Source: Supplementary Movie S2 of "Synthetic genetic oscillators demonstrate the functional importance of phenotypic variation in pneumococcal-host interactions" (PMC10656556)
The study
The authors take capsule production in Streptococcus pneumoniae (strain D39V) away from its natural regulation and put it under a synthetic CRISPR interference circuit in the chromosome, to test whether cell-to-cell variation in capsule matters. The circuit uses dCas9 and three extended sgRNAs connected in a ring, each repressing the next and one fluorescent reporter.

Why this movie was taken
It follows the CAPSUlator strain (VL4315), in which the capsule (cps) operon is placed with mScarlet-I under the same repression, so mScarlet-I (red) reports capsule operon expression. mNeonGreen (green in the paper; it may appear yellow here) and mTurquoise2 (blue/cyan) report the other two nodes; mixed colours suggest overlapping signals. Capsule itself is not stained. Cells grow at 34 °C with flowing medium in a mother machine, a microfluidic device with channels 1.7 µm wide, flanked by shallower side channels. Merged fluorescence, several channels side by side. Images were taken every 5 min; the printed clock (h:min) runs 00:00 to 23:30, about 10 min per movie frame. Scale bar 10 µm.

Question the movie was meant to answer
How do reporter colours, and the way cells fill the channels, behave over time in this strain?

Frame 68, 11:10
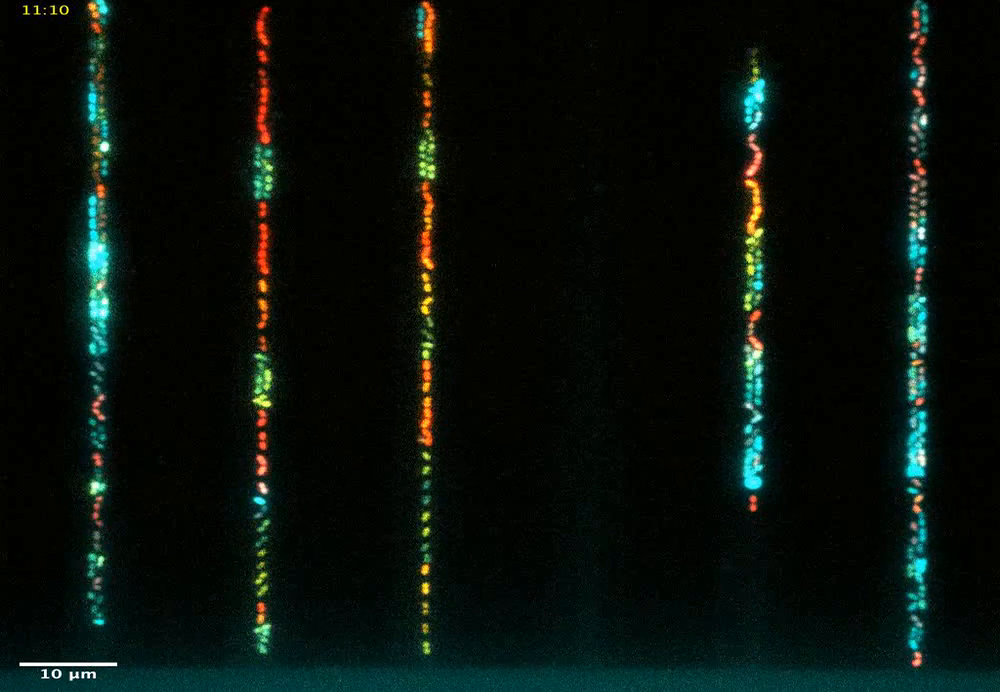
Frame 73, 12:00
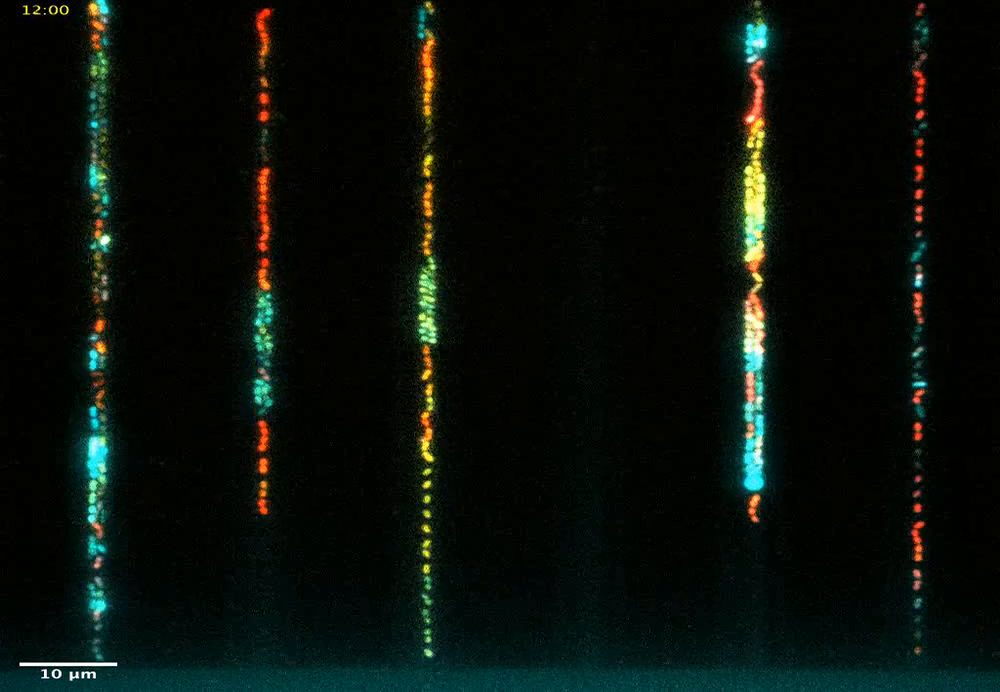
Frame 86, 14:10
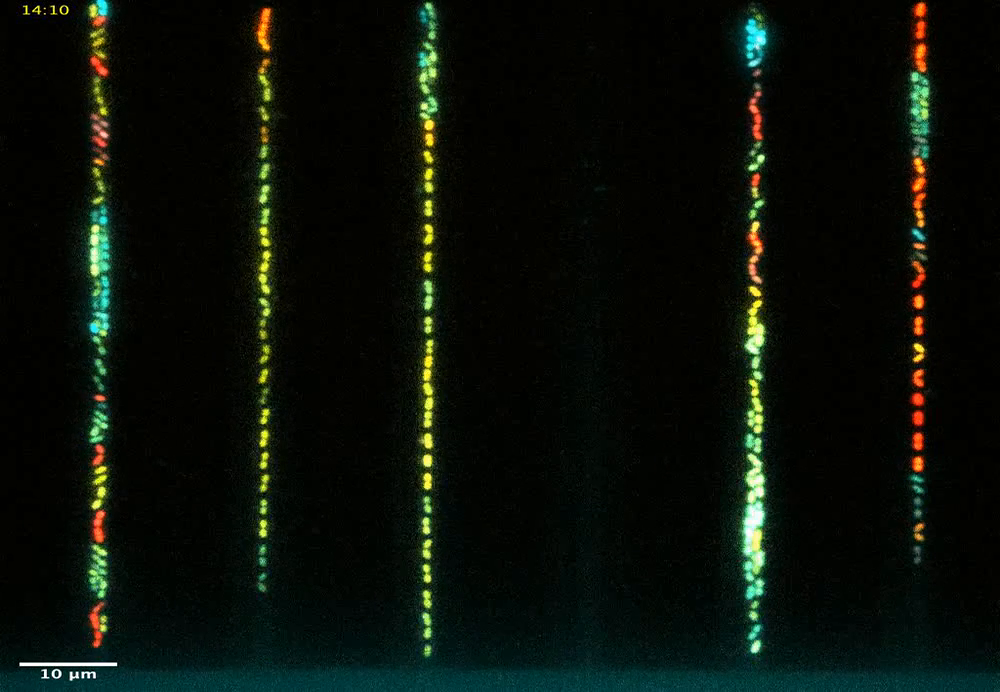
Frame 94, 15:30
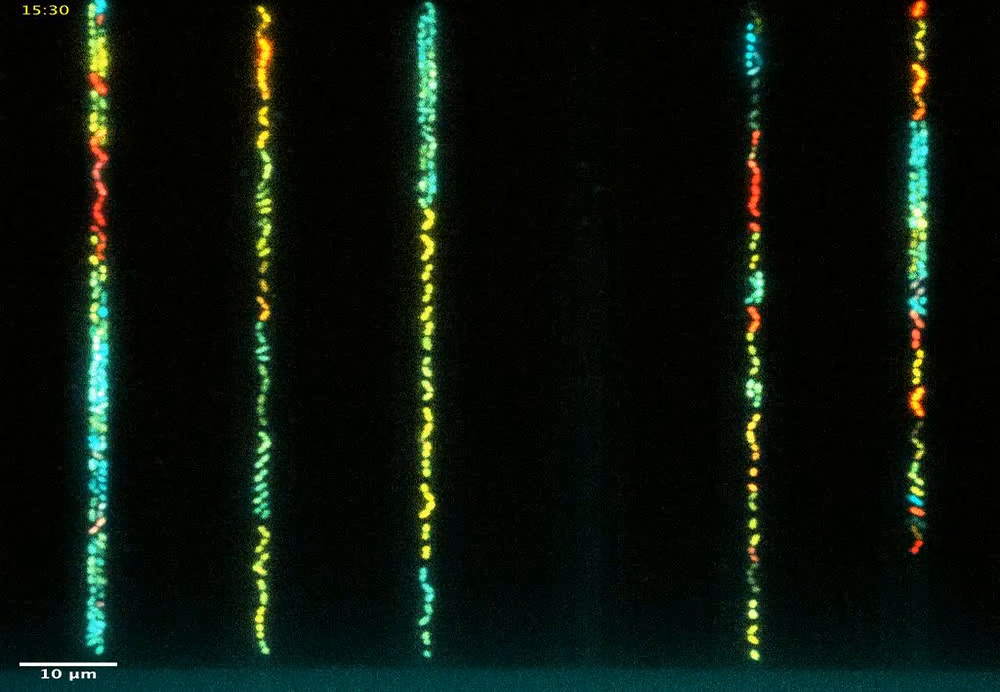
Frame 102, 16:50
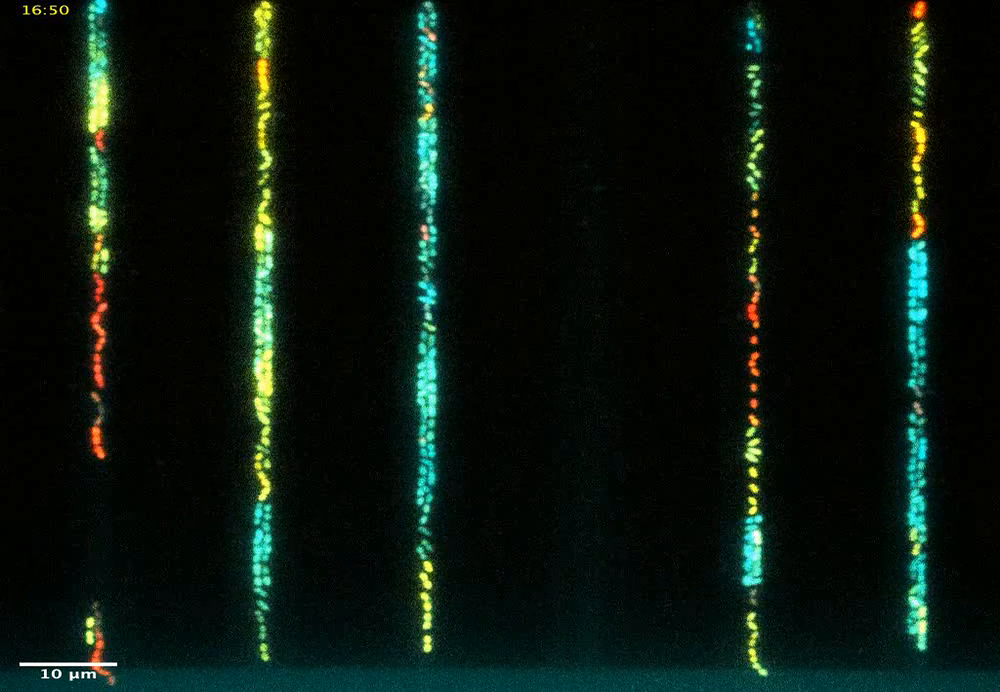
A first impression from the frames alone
A small mTurquoise2 group at the deep end appears to hold its phase for about 13 h while cells beside it go round the ring. Seen: from about 10:40 a compact mTurquoise2-rich group caps this lineage. It is still there, dimmer, at 14:10, 16:40 and 18:10, and the innermost cells still look mTurquoise2-rich at 23:30. Cells directly outward pass through mScarlet-I, mNeonGreen and mTurquoise2 in that time. The group stays only a few micrometres long and fades slowly. Established: stable reporters persist when cells do not dilute them. Inference: these cells either barely grow, so their colour is a record of an old state, or they grow with a circuit stuck in the mTurquoise2 state while their daughters escape and resume cycling. The second case would be a persistent non-cycling, low-cps subpopulation. The notes do not discuss this group.

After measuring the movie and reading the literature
Cyan end cells stopped growing, keeping old colour
A clump of about eight to ten blue cells at the closed end of one channel stays blue for hours because the same cells stop multiplying, so their fluorescent protein is not diluted; most of them then disappear one by one.

What could not be tested comes first: whether the cells are alive, why they stop and how they are lost. The movie is a merged, compressed, partly clipped video without phase contrast or a viability stain.

The cyan cap in one of five Movie S2 lanes is real and appears by frame 47-49, earlier than stated. Counted by one rule, it holds 7-8 cells at frames 58-67, 8-9 at frames 79-90 and 5 at frames 101-104. Over frames 58-90 alone a population at the paper's 35-minute generation time would have doubled about nine times. Outward cells meanwhile move at 3-10 px per frame while the cap stays put. These are therefore non-multiplying cells. They do shift against each other, and identity across the sudden slide at frames 66-72 is weak.

The group shrinks by single-cell losses. All four tracked late losses fall sharply within a frame at the tracked point, though two look more gradual when neighbouring pixels are included. Lysis would fit; dislodgement is not excluded. By frame 115 most of the lane is cyan as well, so persistence for the full 13 hours rests on one or two cells followed by position only.

The stuck-circuit reading lacks support. Cell number never climbs, and three of three tracked orange or yellow cells just deeper were equally static. In Movie S1, two of four lanes carry static caps, one cyan and one yellow, with constant or falling cell number and slowly falling, unclipped fluorescence. The colour retained thus differs from cap to cap. S1 is one movie of one related strain, so I do not extend this beyond the three lanes counted.

The cap was static before the lane jammed at frames 67-78, which makes the jam unlikely as the sole cause. Light damage is possible, yet neighbours grow.

One static yellow cell of three gained red without moving, a weak hint that expression can change after division stops; the other two did not.

The source discards non-growing cells in its analysis but does not describe this cap in the text, Fig. 2, Fig. 3 or Supplementary Fig. S2. The nearest paper opened models a repressilator whose non-growing interior stops oscillating when its proteins are stable. What remains is an ordinary pneumococcal instance, and a reminder to check growth before reading colour as circuit state.

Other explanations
1. Growing cells stuck in the mTurquoise2 state that shed cycling daughters: about 0.04. Against: cell number does not rise in 46 counted frames and falls at the end; non-cyan static cells exist. Not excluded: an occasional division hidden in the jam, frames 68-78, when counts vary 6-10.
2. Turnover of different cyan cells: about 0.05 for frames 48-104; about 0.25 for the last hours, when position is the only identity.
3. Jam at frames 67-78 as sole cause: about 0.1. The cap was already static at frames 47-57.
4. Light damage: about 0.2 as contributor. Blue light arrests other bacteria (PMC7193368), but outward cells in the same field grow.
5. Effect of the capsule circuit: about 0.1. Static caps also occur in S1 in 2 of 4 lanes, but that is one movie and no capsule stain exists.
6. Non-growing but non-frozen circuit: see novel case.
7. Display artefact creating the cap: about 0.02; clipping does hide intensity changes.

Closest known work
PMC7509427 (opened), nearest: simulated repressilator coupled to growth by dilution; with negligible protein degradation a non-growing interior does not oscillate and static rings form. Same principle; differs as a model of E. coli colonies. Left as new: only a pneumococcal instance at a channel's blind end.
PMC6789134 (opened): repressilator phase progresses with divisions and reflects growth lost under novobiocin. Same principle, drug-imposed, E. coli.
PMC10656556 (source): discards non-growing cells; no description of this cap.
PMC4836754 (opened): csrA old-pole E. coli cells stop dividing; mutant, no oscillator.
PMC7193368 (opened): blue-light growth arrest in B. subtilis, E. coli and Caulobacter; possible cause only.
PMC7265303 (opened): E. coli CRISPRlator; no matching passage found.
PMC12074638, PMC11963536: listings only, not opened.

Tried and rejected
MTurquoise2 intensity in S2 as a measure of synthesis or fading: clipped. Debris at x=427 as bleaching control: overlaid by cells. Pattern correlation after frame 115: does not discriminate. First cap count with a zone ending at track 11 (6-7 at frames 48-65) set against a wider late zone (8-10): zones differ, so it looked like growth; repeated with one rule. Rigid-pattern claim: dropped, pair distances change. Track survival as evidence of identity: dropped, because track 16 is mis-joined. 'Exports no cells': narrowed to 'cell number does not rise', since single departures are not separable from lysis. Searches in checks gave no closer match from titles and openings.

